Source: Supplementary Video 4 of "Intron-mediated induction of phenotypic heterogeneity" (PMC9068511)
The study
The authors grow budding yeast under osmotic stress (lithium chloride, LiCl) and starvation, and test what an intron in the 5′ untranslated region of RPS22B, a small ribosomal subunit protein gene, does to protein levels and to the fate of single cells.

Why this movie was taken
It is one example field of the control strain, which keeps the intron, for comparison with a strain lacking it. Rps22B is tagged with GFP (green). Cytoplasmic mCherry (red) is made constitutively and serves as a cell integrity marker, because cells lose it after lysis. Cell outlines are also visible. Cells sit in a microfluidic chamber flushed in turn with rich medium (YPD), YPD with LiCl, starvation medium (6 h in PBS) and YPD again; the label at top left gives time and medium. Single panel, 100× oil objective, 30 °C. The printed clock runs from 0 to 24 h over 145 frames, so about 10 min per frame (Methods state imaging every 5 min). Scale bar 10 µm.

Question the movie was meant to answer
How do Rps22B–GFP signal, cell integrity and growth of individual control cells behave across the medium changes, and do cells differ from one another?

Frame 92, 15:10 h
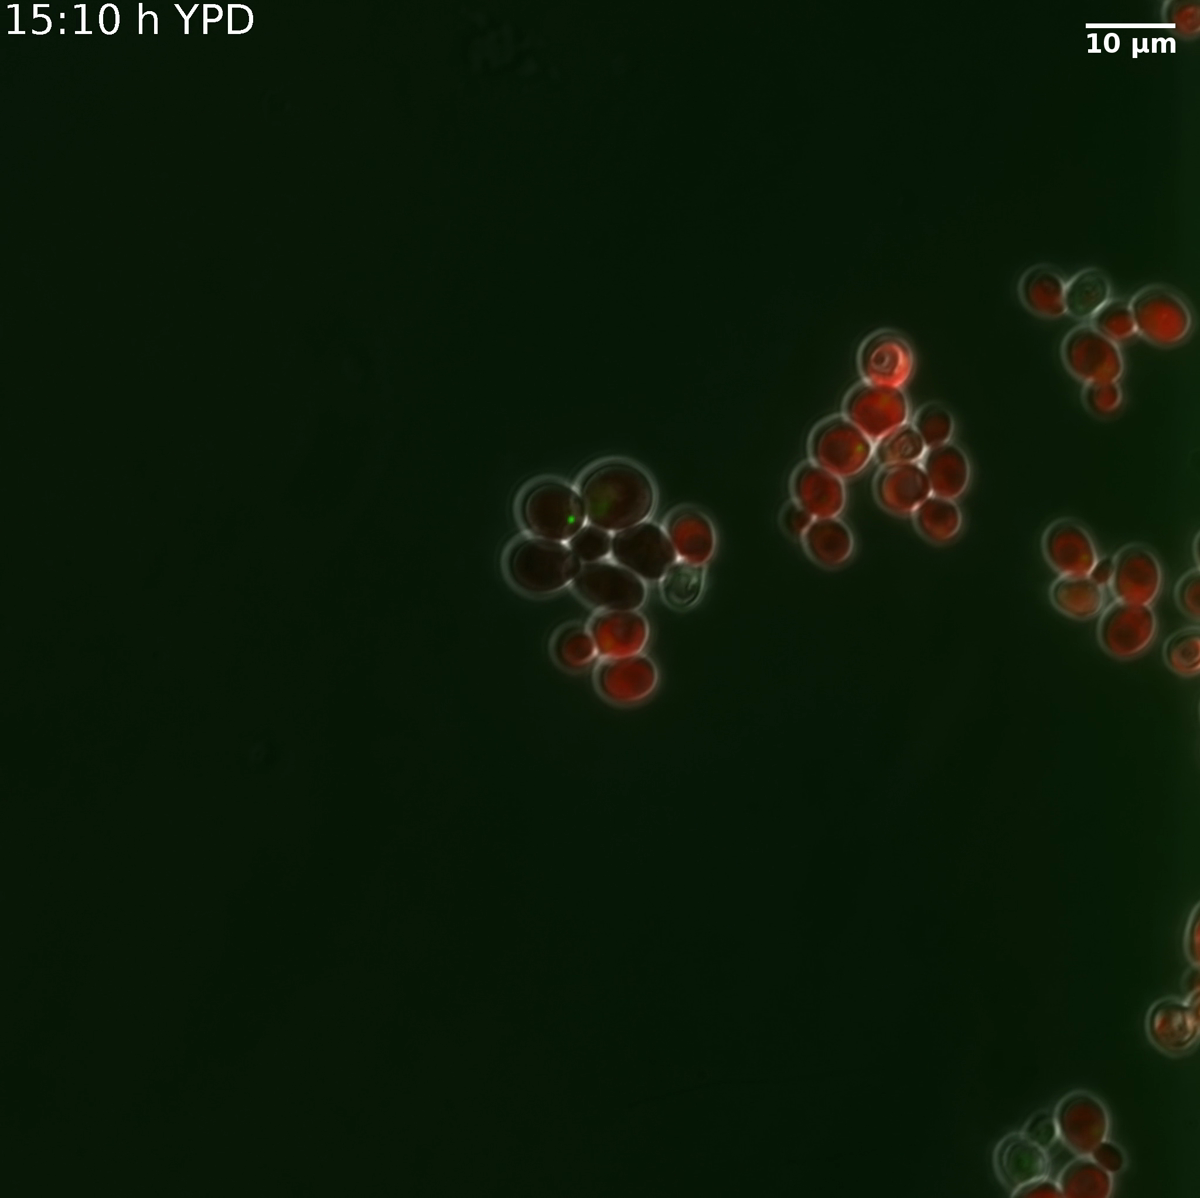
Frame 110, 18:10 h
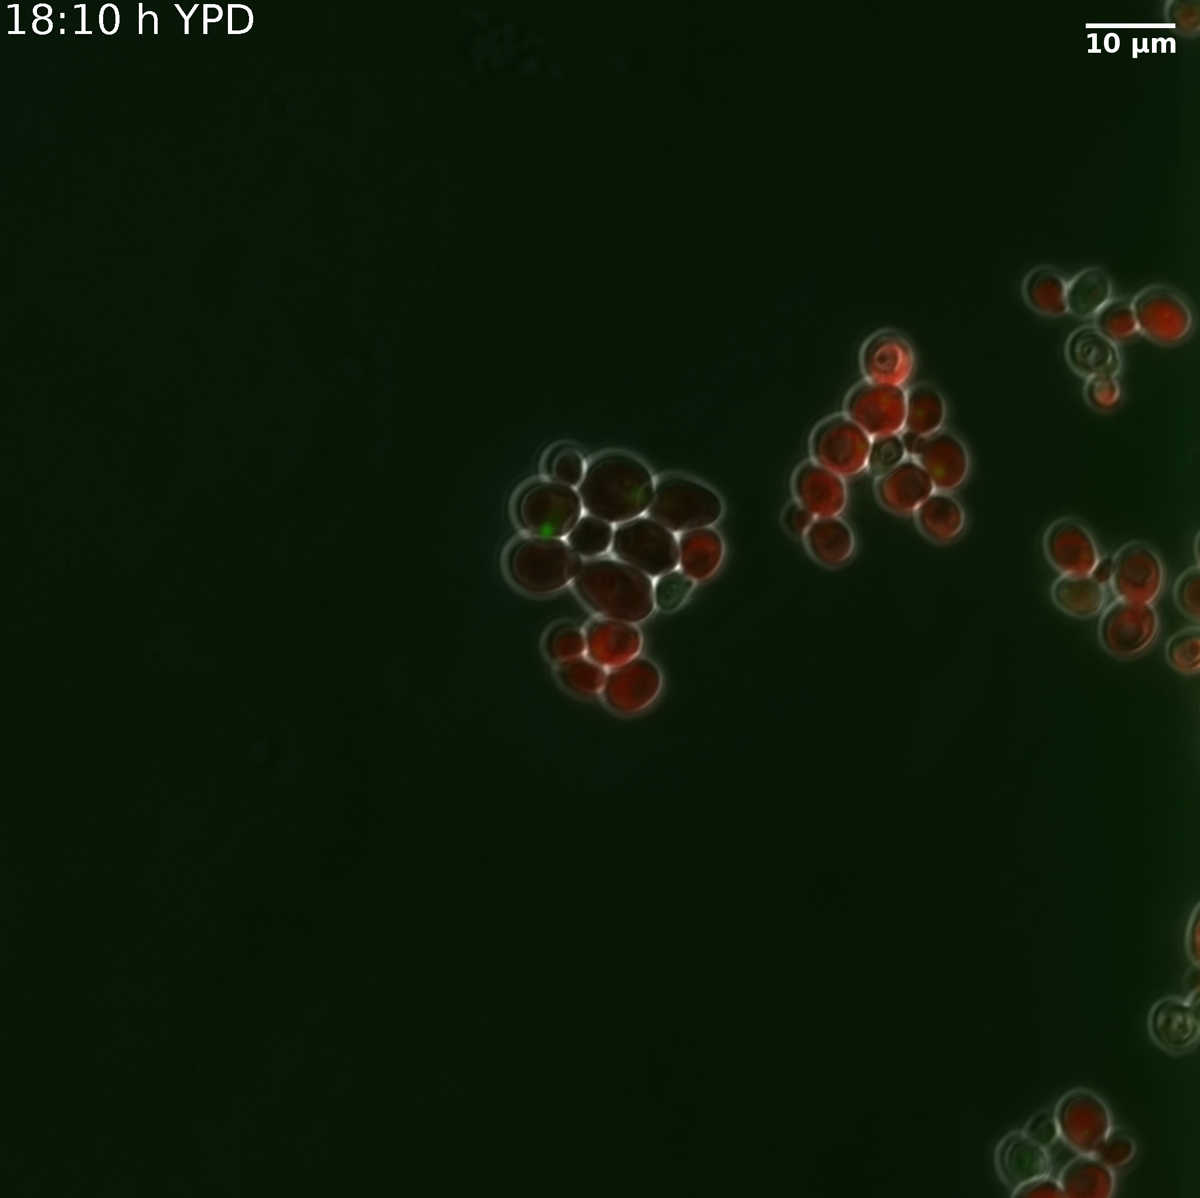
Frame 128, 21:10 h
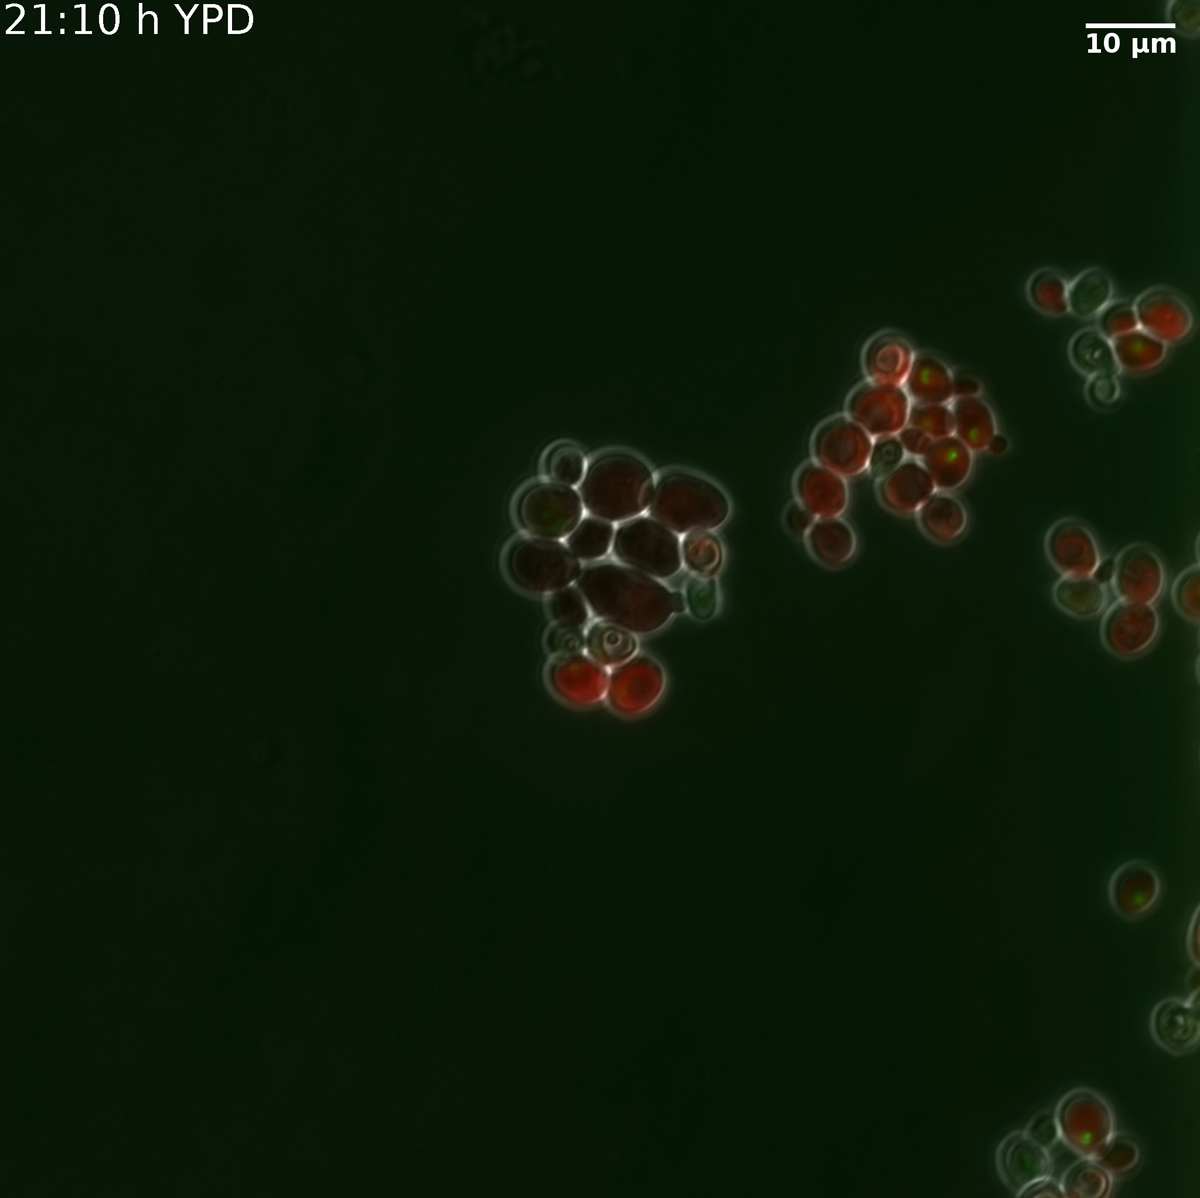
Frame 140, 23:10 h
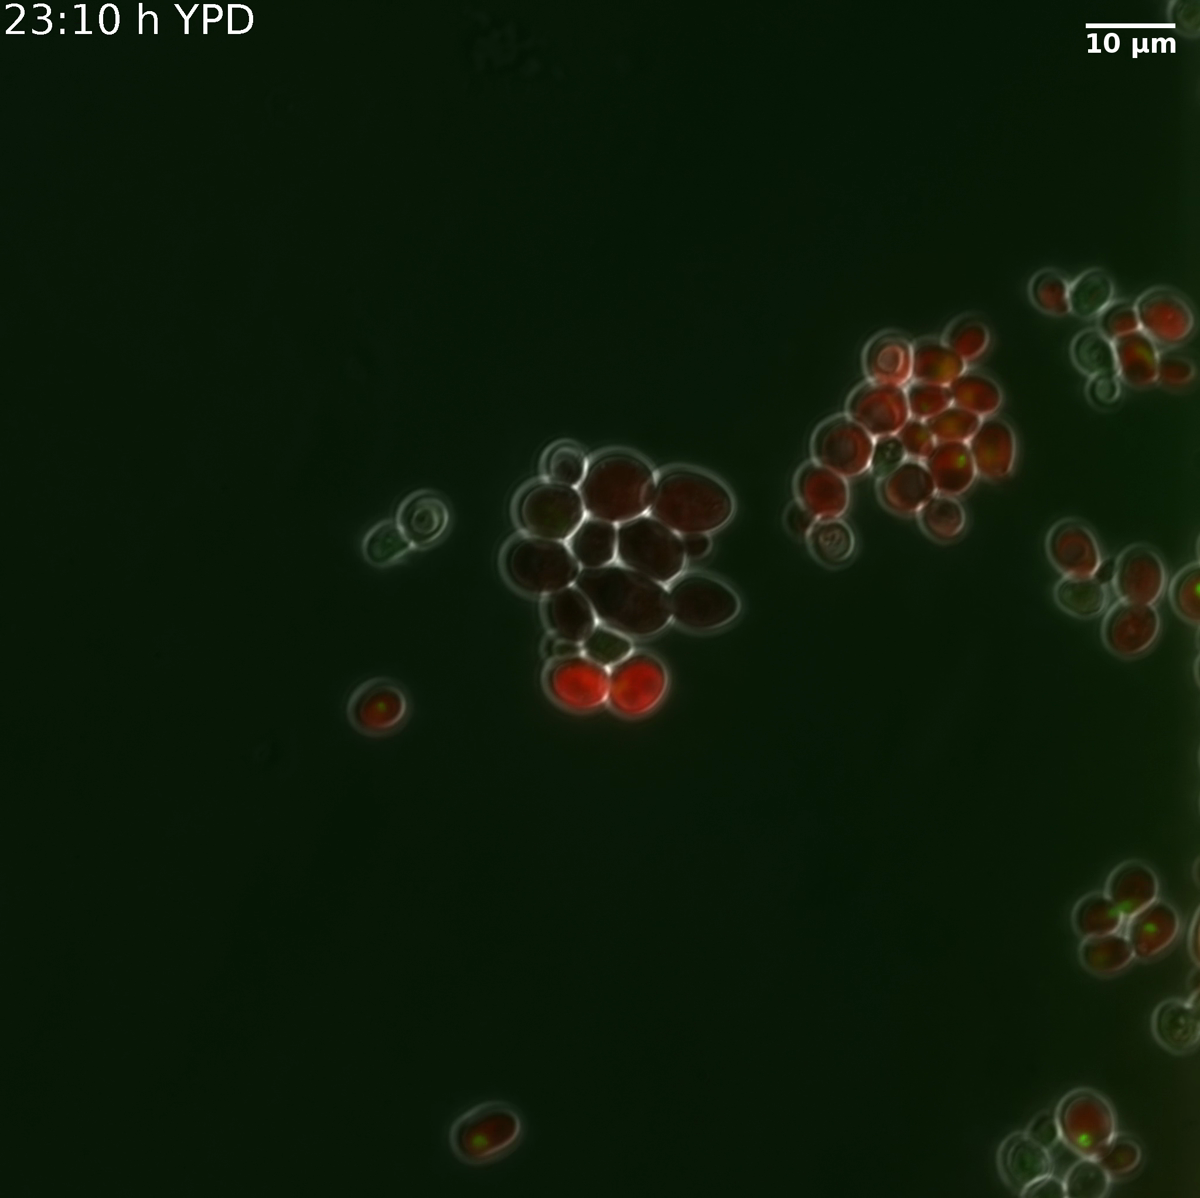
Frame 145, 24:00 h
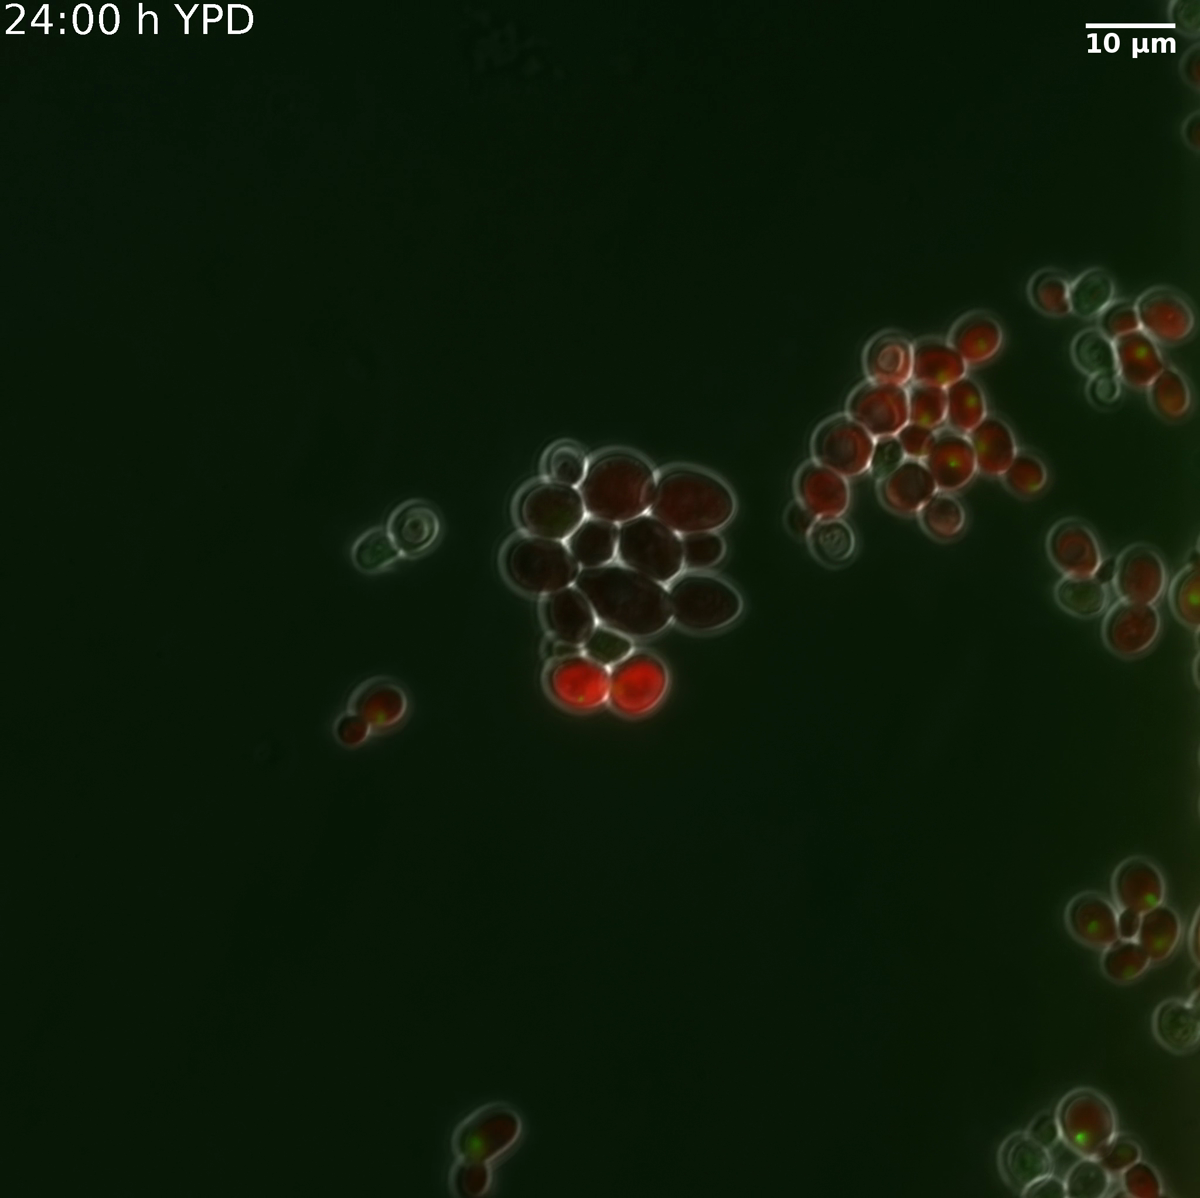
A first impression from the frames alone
A non-growing cell builds one of the brightest Rps22B–GFP spots. Seen: its spot rises about five-fold from 19:10 to 21:10 and stays bright to 24:00 with no enlargement or new bud. Inference: this looks more like accumulation than recovered ribosome production. Possible causes are blocked pre-40S assembly or export, rRNA shortage leaving orphan Rps22B, or misfolded tagged protein. It could also be a slow restart caught early.

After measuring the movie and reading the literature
Late nucleolar Rps22B spot in slowly enlarging cell
One starved yeast cell relights its Rps22B–GFP spot about 7 hours after food returns; it makes no new bud by the end of the movie but is slowly enlarging, so a late restart is more likely than a stuck cell piling up protein, though the cause was not tested.

What cannot be tested comes first. The movie has no nucleolar, rRNA or chaperone marker and stops at 24 h, and the target made 0 new buds before then. The claim concerns one cell.

A starved yeast cell must restart ribosome production to grow. In this strain the authors call the bright Rps22B–GFP spot nucleolar and say it vanishes in starvation and re-emerges in cells that start growing again. The first reader saw a lower-edge cell relight very late and suggested it was a non-growing cell accumulating protein.

The relighting is real. The net peak rises from 16 at 19:10 to 84 at 21:10, then to about 105-140, while local background stays at 19 and nothing clips. The rise is smooth over about 20 frames.

The cell is not idle. Its outline grows 28% from refeeding to the end and 10% in the window, after being flat in PBS. The one usable comparator is 2207 and 2239 px² at the two ends. The attached bud, formed in LiCl, grew after refeeding and shows a faint spot from about 21:30. So 'no enlargement' fails, while 'no new bud' holds.

The spot is not outside the field's range: the cell's mother had summed signal of 13,194-17,132 before starvation, against about 9,000-10,000 here, where it levels off. But it is brighter than this cell's own spot just before starvation (peak below 57 at f37), when it was a new daughter.

Video 2 gives mixed support. Of four old cells with a traced returning spot, one buds about 1.9 h after its spot appears and then divides it; a second resembles ours, with a small adjoining bud that enlarges and gains a spot while the main spot keeps rising; two show no bud that I noticed. In Video 3, viewed by eye, spots sit in cells that bud. Video 1 shows no clear return. Coupling is loose in the other direction too: some cells enlarge or bud with no visible spot, and one bright spot here faded by f124.

My reading is a slow, late restart, at about 70%. Accumulation in a stuck cell keeps about 20%: orphan ribosomal proteins are known in yeast, and nothing here tests for them. Fig. 3 and Extended Data Fig. 7 use Rps22B level before starvation and do not plot the return of spots. The kind of event is in the source paper; what is left is one slow cell. Following such cells past 24 h with a nucleolar marker would decide.

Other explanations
1. Accumulation in a cell stuck in the cycle (blocked pre-40S assembly or export, orphan or misfolded Rps22B): about 20%. For: no new bud in 4.5 h, brightest late spot, brighter than its own level before starvation, slow growth; Video 2 cell A's spot also climbs to the end. Against: the cell enlarges, its signal levels off, and the level does not exceed that of other cells before starvation. Not excluded, since no test for it exists in this data.
2. Change of focus as main cause: about 5%. For: another cell's spot flips 158, 71, 141 over f107-116. Against: a smooth rise in summed signal over about 20 frames, outline unchanged by eye. No z-stack.
3. Display or background change: about 2%. Local background 18.7-19.0 over f74-144, median cell signal about 18 to 22, peak green 214, not clipped.
4. A late switch to higher Rps22B expression, independent of restart: cannot be separated (within the remainder).

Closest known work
Nearest: PMC9068511 (source, opened): same protein and experiment, same return of nucleolar signal in cells restarting growth. Left over: one slow cell with no new bud in 4.5 h, which is a detail and not a new finding. PMC6453566 (opened, passages): blocked ribosome assembly in yeast makes newly made r-proteins, including Rps26, insoluble, shown by fractionation, with Rps3 little affected; in the passages read there is no refeeding and no Rps22B. PMC11572482 (opened, review passages): orphan r-proteins form reversible condensates at the nucleolar edge under heat stress; it would fit the rival, but no chaperone marker is available here. PMC6579557 (not opened, abstract opening only): arrested ribosome biogenesis activates an Hsf1 programme.

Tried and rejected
Background shift and clipping rejected as causes of the rise; focus judged unlikely. 'Abnormally bright' rejected against other cells before starvation, but not against this cell's own earlier level. Two of three area comparators mis-traced and unused. Checks failed on a missing module and were rerun as 6 and 7. Not done: systematic scoring of spot against growth in all cells; quantification of Videos 1 and 3; no tool calls remained. Four literature searches (34-37) found no other paper on Rps22B spots in single cells during refeeding.

